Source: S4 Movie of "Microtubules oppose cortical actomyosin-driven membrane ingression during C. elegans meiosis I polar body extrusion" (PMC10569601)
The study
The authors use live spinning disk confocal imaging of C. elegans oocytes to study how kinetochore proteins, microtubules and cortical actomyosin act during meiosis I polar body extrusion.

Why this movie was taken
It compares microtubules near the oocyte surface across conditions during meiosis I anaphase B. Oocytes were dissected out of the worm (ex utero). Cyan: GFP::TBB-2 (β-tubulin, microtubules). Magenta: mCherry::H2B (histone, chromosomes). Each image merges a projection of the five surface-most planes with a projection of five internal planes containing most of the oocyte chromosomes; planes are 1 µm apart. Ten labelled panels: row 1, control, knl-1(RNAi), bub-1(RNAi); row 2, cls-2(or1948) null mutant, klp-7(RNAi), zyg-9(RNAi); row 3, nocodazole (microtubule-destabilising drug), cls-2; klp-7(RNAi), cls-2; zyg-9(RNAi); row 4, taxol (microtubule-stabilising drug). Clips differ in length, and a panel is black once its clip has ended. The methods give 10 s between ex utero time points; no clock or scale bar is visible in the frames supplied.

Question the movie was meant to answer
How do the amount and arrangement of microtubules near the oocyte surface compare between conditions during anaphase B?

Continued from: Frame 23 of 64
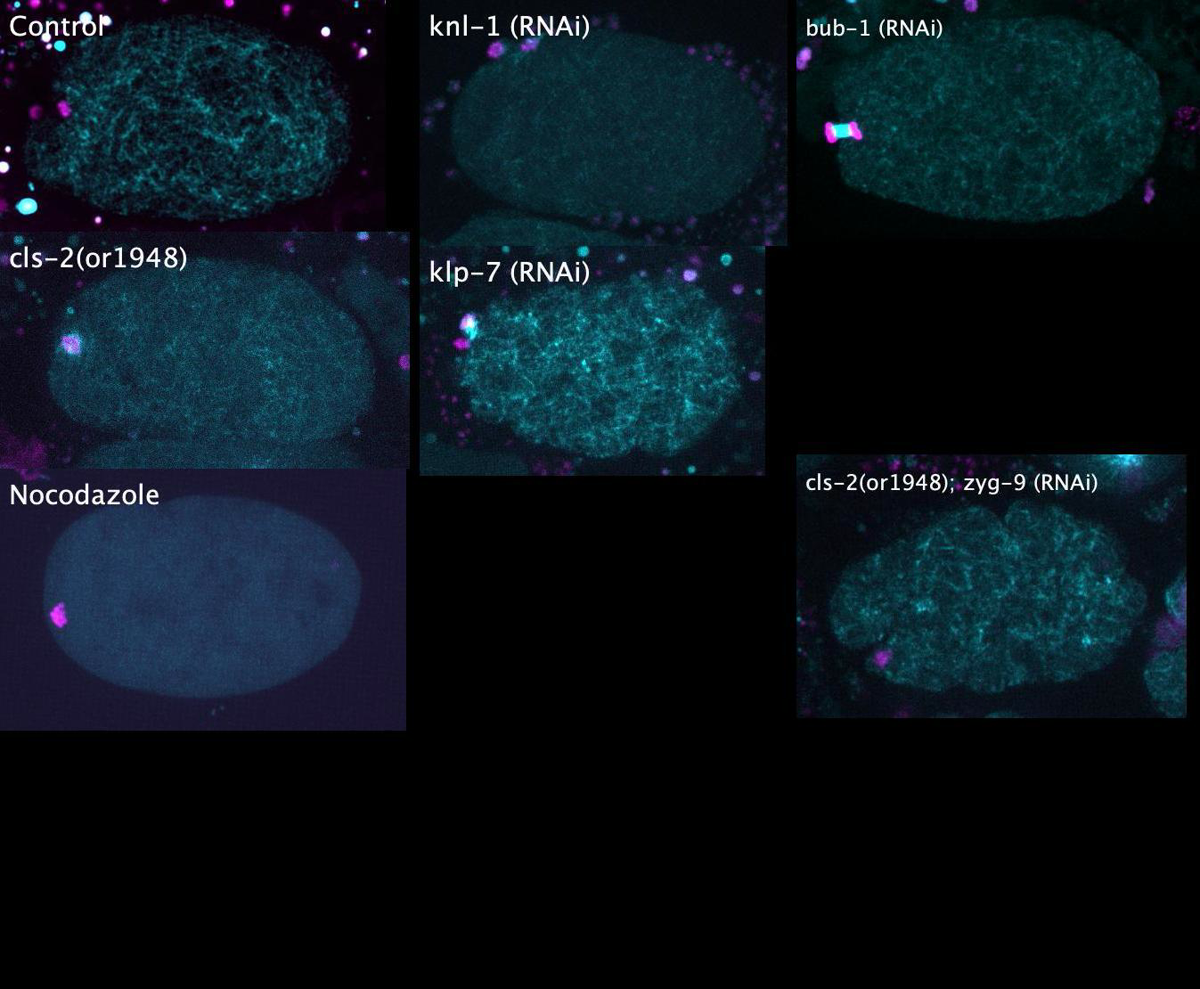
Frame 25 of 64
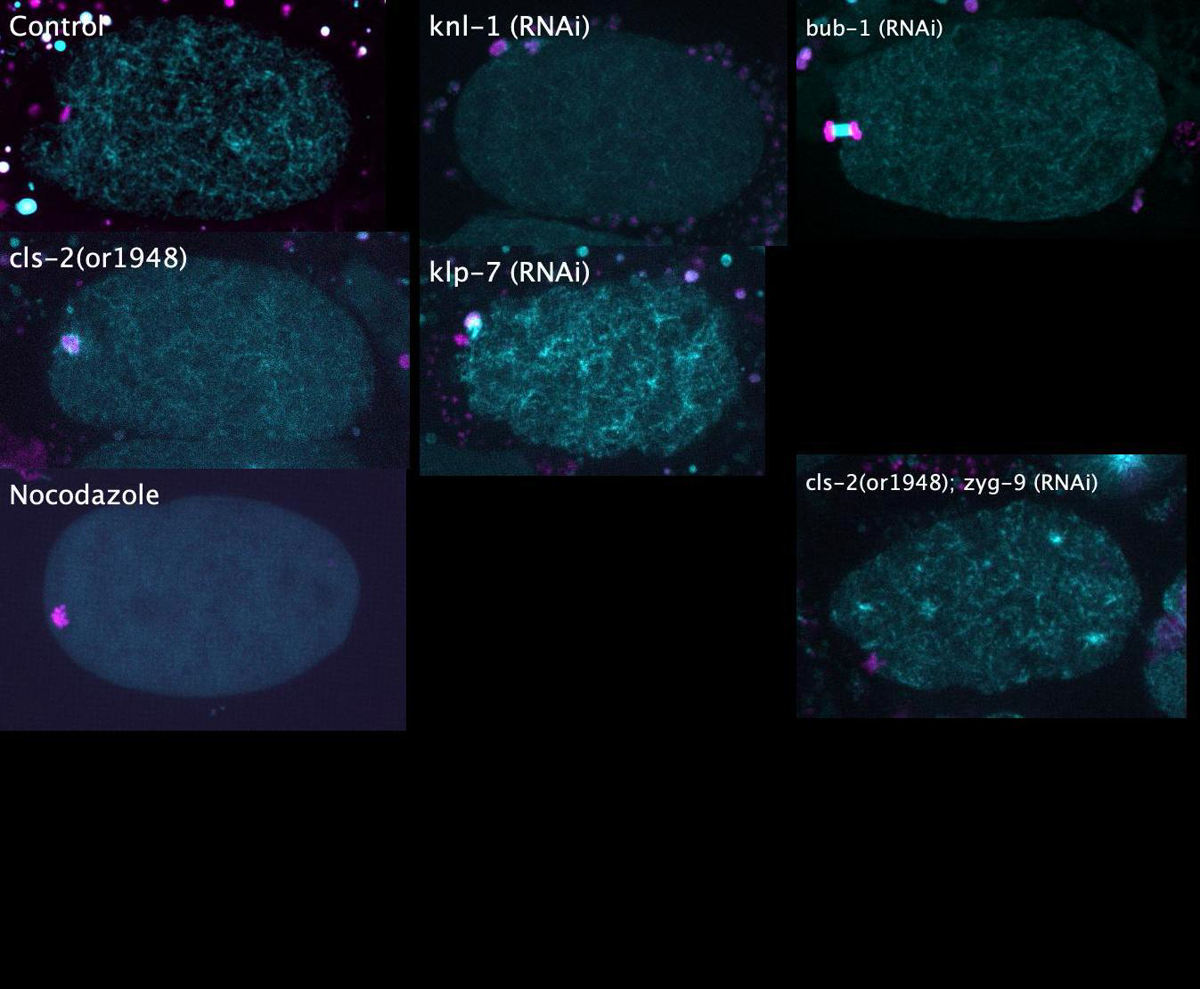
The cls-2; zyg-9 oocyte presents a smoother outline over roughly 20 seconds: its lobes and sharp notches look shallower. The contraction may have eased, but its chromosomes fade and lie nearer the oocyte edge at the same time, so the imaged planes have probably shifted and relaxation is not certain. Meanwhile tubulin concentrates into several star-like foci, most clearly opposite the chromosomes. Motors may be gathering filaments into small asters, or microtubules may be nucleating locally; the same depth shift could also bring deeper clusters into view. The chromosomes remain in one cluster.

The control network shifts from long curved strands toward shorter, tufted ones, and without KLP-7 the filaments also bunch around brighter foci with sparser gaps. Clustering of short filaments is therefore not unique to the double perturbation. The control chromosome sets are now about twice as far apart as at the start.

The bub-1 surface shows longer, faint filaments, while its tubulin band still links separated chromosome sets. The cls-2 and knl-1 networks remain faint, and nocodazole still leaves no filaments.

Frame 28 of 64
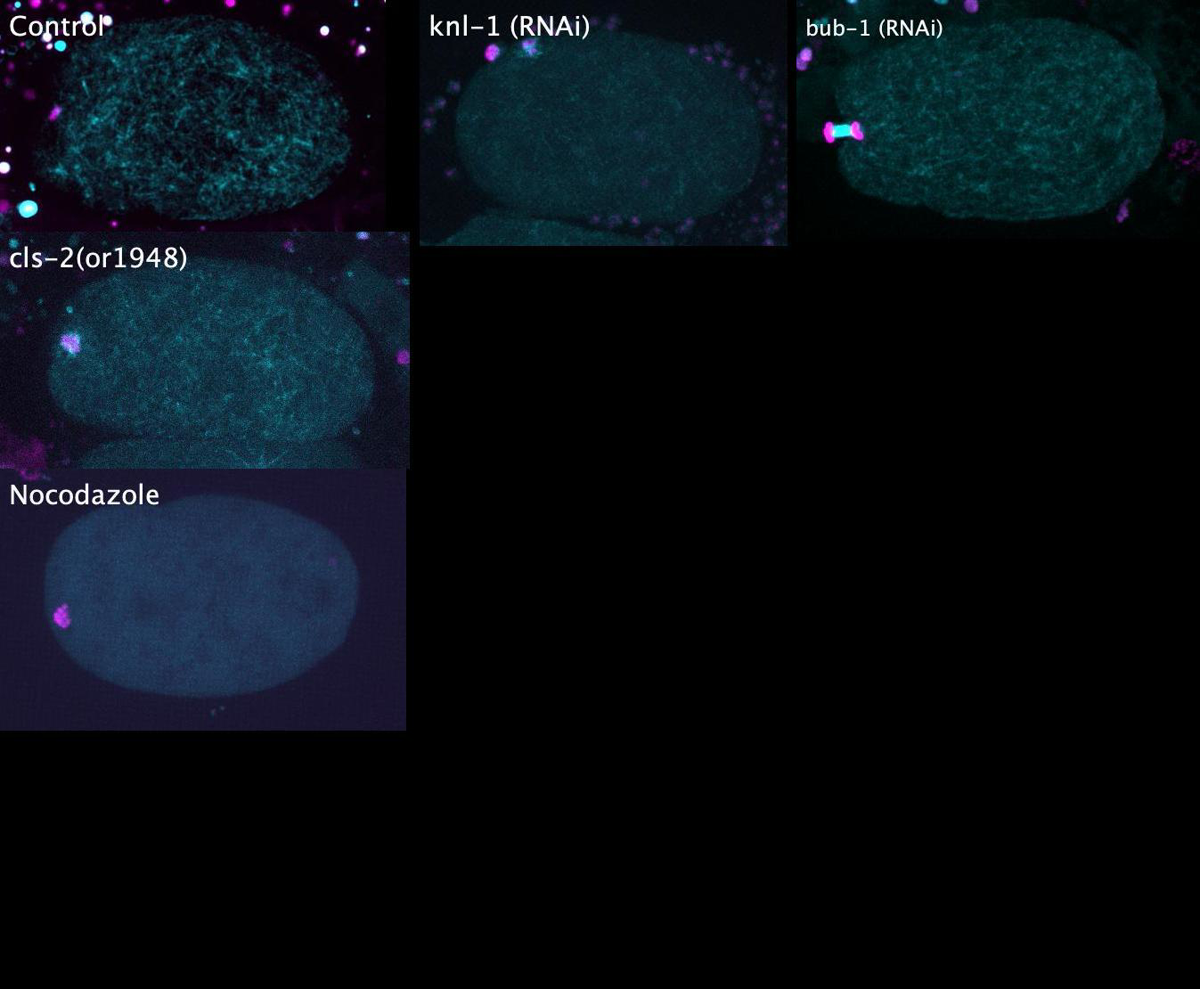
The bub-1 and control oocytes are reorganising their surface microtubules over roughly 30 seconds, probably because cortical or cytoplasmic flow is bending and aligning filaments that also turn over. In other work, streaming in these meiotic cells depends on microtubules and kinesin-1 (PMC11288632), so filaments and cytoplasm could move each other. After bub-1 knockdown, faint scattered filaments become longer, more parallel strands that curve along the oocyte edge opposite the chromosomes. The control passes from tufts through long strands to arcs whose centre is only slightly sparser than the ends. Arcs therefore do not require losing CLS-2 or KLP-7, but the marked central thinning of cls-2; klp-7 is not matched here.

The cls-2 mutant's filaments become slightly more distinct, with a few small clusters, but stay much sparser than the control's, and its chromosomes remain one cluster. The bub-1 sets edge farther apart, and their tubulin band is now much narrower than when the sets first resolved, which fits a compacting midzone.

Without KLP-7, bright foci disperse and re-form elsewhere within a dense mesh before the clip ends, so these foci are transient. The knl-1 surface network stays faint, while a little tubulin reappears around its inner chromosome set. Nocodazole still shows no filaments.

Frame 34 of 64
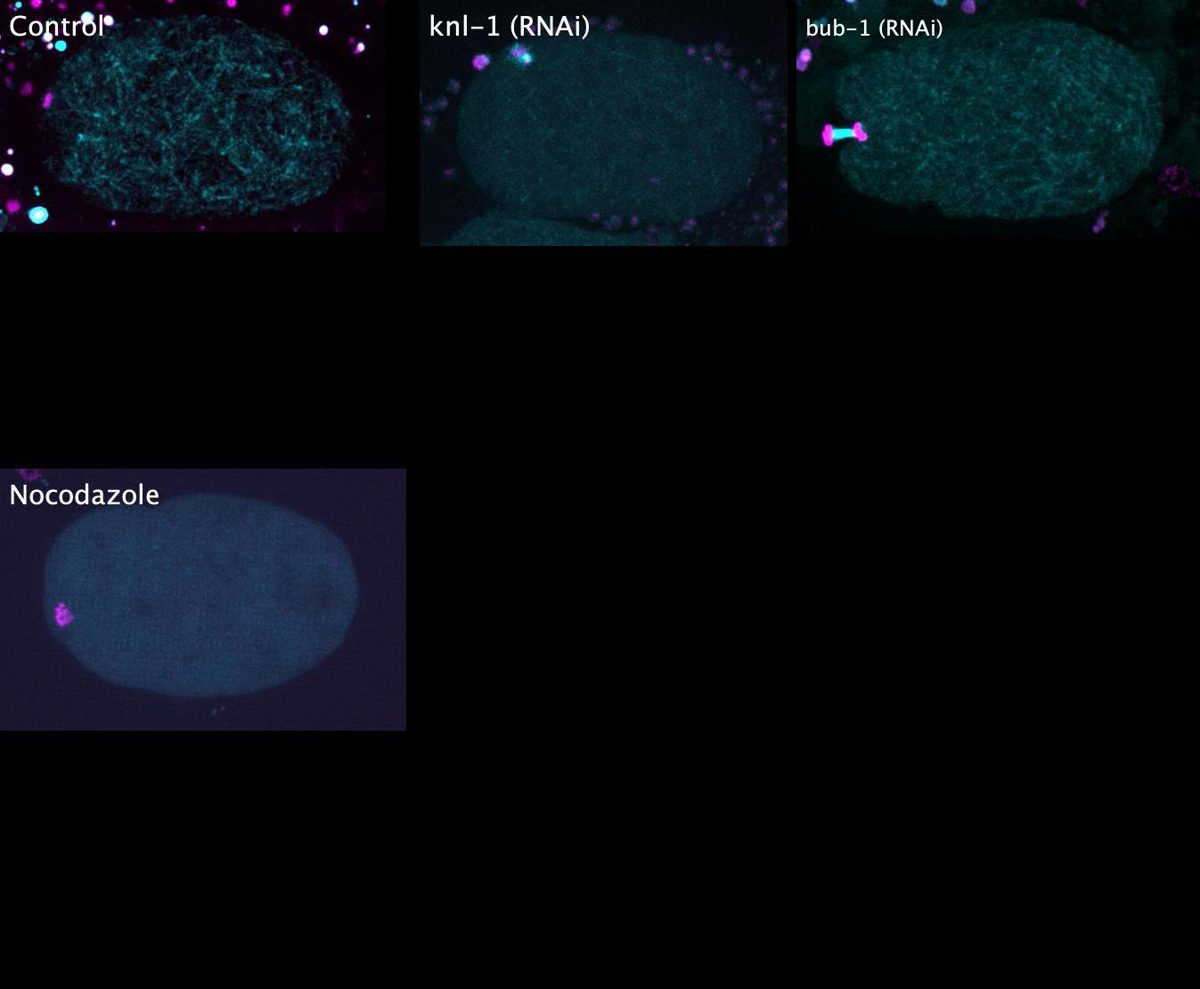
The bub-1 oocyte is still in anaphase B over roughly a minute: its chromosome sets move about 15% farther apart while the tubulin band between them lengthens and thins by about a fifth. That pairing fits midzone microtubules sliding as the bundle narrows, and makes tilt less likely because tilting would usually shorten the projected spindle. The bub-1 surface gains a notch on its flank and an indentation beside the inner chromosome set, probably from actomyosin contraction. Curved strands persist along the oocyte edge opposite the chromosomes, while much of the remaining surface is a matted mesh of shorter segments.

The control appears to be leaving its contractile phase: the lobe beside its chromosomes disappears and the outline rounds up. Its two chromosome sets now lie closer together than before, perhaps because the extruded set is pressed back against the rounding cell or because the pair has tilted. Its arcs give way to crossing filaments and tufts, so the aligned arrangement passes quickly there.

The knl-1 network stays faint, but tubulin builds up around its inner chromosome set, probably the start of meiosis II spindle assembly. Nocodazole leaves no filaments, and its chromosomes remain one slightly looser-looking cluster. The cls-2 clip ended without chromosome separation.

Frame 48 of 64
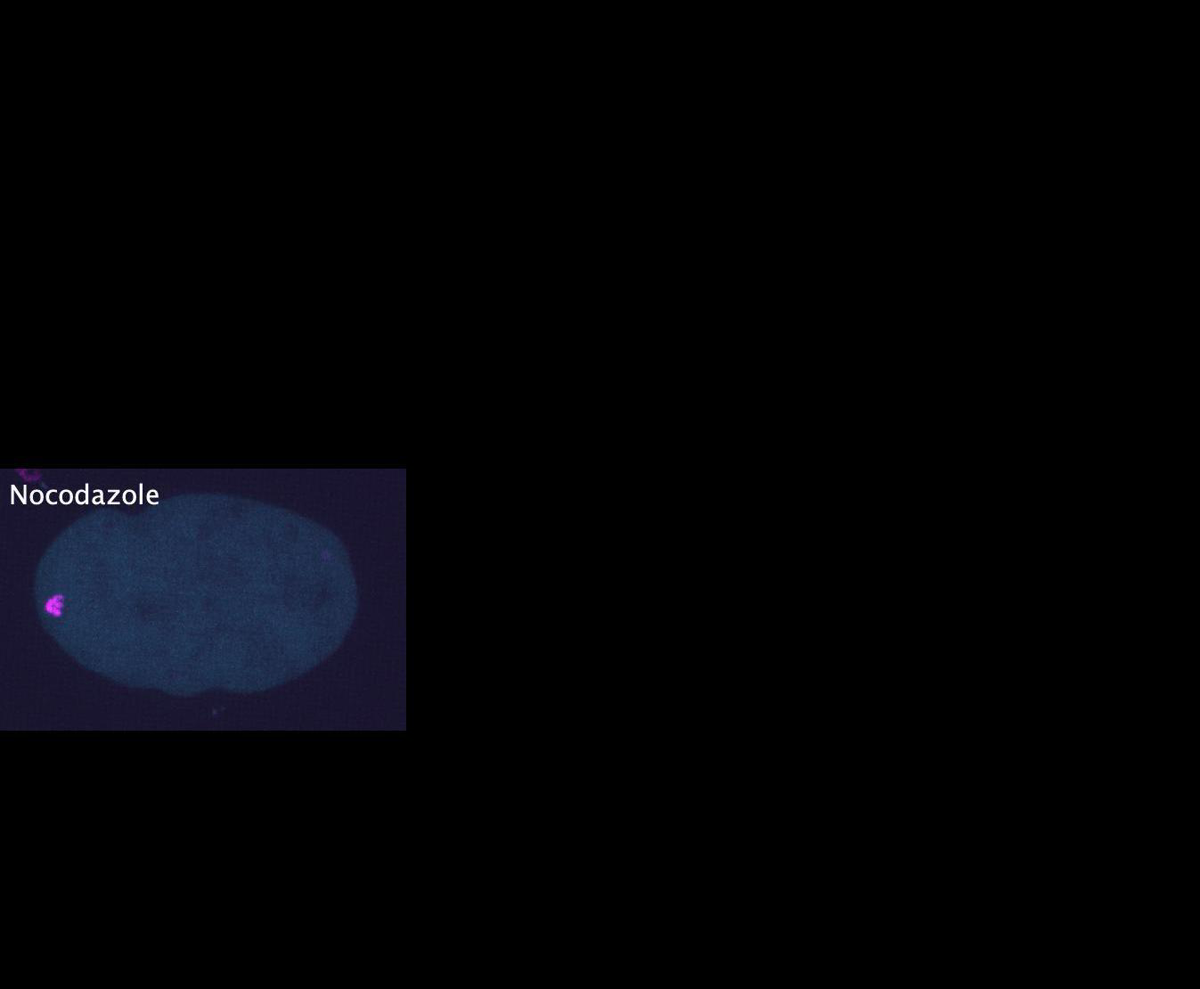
The nocodazole oocyte now contracts its cortex without a visible microtubule network: over roughly two minutes, shallow indentations appear along both flanks and the chromosome end bulges outward. The smooth outline I kept noting was therefore not a permanent lack of contractility; actomyosin probably still deforms the surface, only late or weakly here. Its chromosomes shift toward the bulging end and round up into a lobed cluster. They keep about the same distance from the cortex, so they are probably carried passively with it, and they do not separate.

Before its clip ended, the bub-1 oocyte kept driving its chromosome sets apart, by more than a third over this interval, with the outer set beyond the main cell outline, consistent with a forming polar body. The midzone tubulin tapered into a wedge, narrowest near the inner set, whose chromosomes spread into a loose row across the spindle axis. Microtubules may be losing their hold or disassembling on that side, or the closing cortex may be squeezing them. The flank notch shallowed, and the surface network became finer and more speckled. The control and knl-1 clips have also ended; in knl-1, tubulin was still gathering around the inner set in its last images.

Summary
The oocyte uses an acentrosomal spindle to separate chromosomes while the cortex folds, above a dynamic microtubule network beneath the surface. Times assume one frame per 10 s.

The control is in anaphase at the start, and its chromosome sets are twice as far apart by about 4 min. The knl-1, bub-1, klp-7 and taxol oocytes also separate two sets; zyg-9 parts its chromosomes only unequally. The bub-1 midzone lengthens and thins until its clip ends at about 7.7 min, with its sets 2.5 times as far apart as when first resolved. In knl-1, tubulin gathers around the inner set from about 4.5 min, probably as a meiosis II spindle. The cls-2, cls-2; klp-7, cls-2; zyg-9 and nocodazole chromosomes stay in single clusters.

Folds, probably made by actomyosin, come and go over tens of seconds to minutes. Nocodazole-treated cortex indents from about 7 min and stays shallowly folded to the end. Surface filaments rearrange between meshes, tufts and arcs, consistent with turnover and movement by flow. Conditions keep their broad differences in network amount, although filament contrast drifts by about a third in the control (up) and knl-1 (down).

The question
The movie answers this partly. The control has a fine, extensive network. It is fainter in knl-1 and bub-1 knockdowns and sparse in cls-2 mutants (frames 1, 18, 28); bub-1's faintness may partly be display scaling, because its filaments are clear once brightened. The klp-7 and zyg-9 oocytes have dense, brighter networks, matching reports that both proteins limit cortical microtubules (PMC11288632, PMC7328010). Both double perturbations retain far more filaments than cls-2 alone: long bundles with klp-7 knockdown, short clumps with zyg-9 knockdown (frames 1, 18, 22). Nocodazole leaves none visible; taxol gathers thick bundles peripherally, especially around the spindle (frame 18). Extremes are clear. Moderate differences are not, because each condition has one oocyte, displays differ, and clips are not stage-matched: bub-1 starts with one unresolved mass.

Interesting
1. The cls-2; klp-7 bundles sweep into arcs while the middle thins over about 40 s (frames 15–19), then holds. Control and bub-1 networks show arcs without such thinning. Streaming in these cells needs microtubules and kinesin-1, and klp-7 knockdown increases it (PMC11288632), so streaming may sweep the bundles. I am confident in the pattern, less so in the cause. Tracking yolk granules and filament ends together, with kinesin-1 or myosin removed, would test it.

2. The nocodazole cortex folds despite no visible filaments (frames 42–64), so folding does not need this network. Late, shallow folding is not typical of the drug: another nocodazole oocyte in the paper's membrane movie folds deeply within about 2–3 min. There, cls-2, knl-1 and bub-1 oocytes also fold deeply, whereas klp-7, zyg-9 and both double-perturbed oocytes fold less away from the spindle. Cortical microtubules may therefore stiffen the surface, as proposed for CLS-2 (PMC7571700). My confidence is moderate, because this movie's cls-2 oocyte stays smooth. Membrane and tubulin imaged together in many stage-matched oocytes would test it.

3. Taxol bundles concentrate at the chromosome end (frames 1–19), and the inner chromosome set breaks into pieces as they thicken. Spindle-derived signals may favour assembly there, or contraction may pack stable bundles. The accumulation is clear in this oocyte; its cause is uncertain. Labelling growing plus ends, and repeating with myosin inhibition, would distinguish assembly from transport.

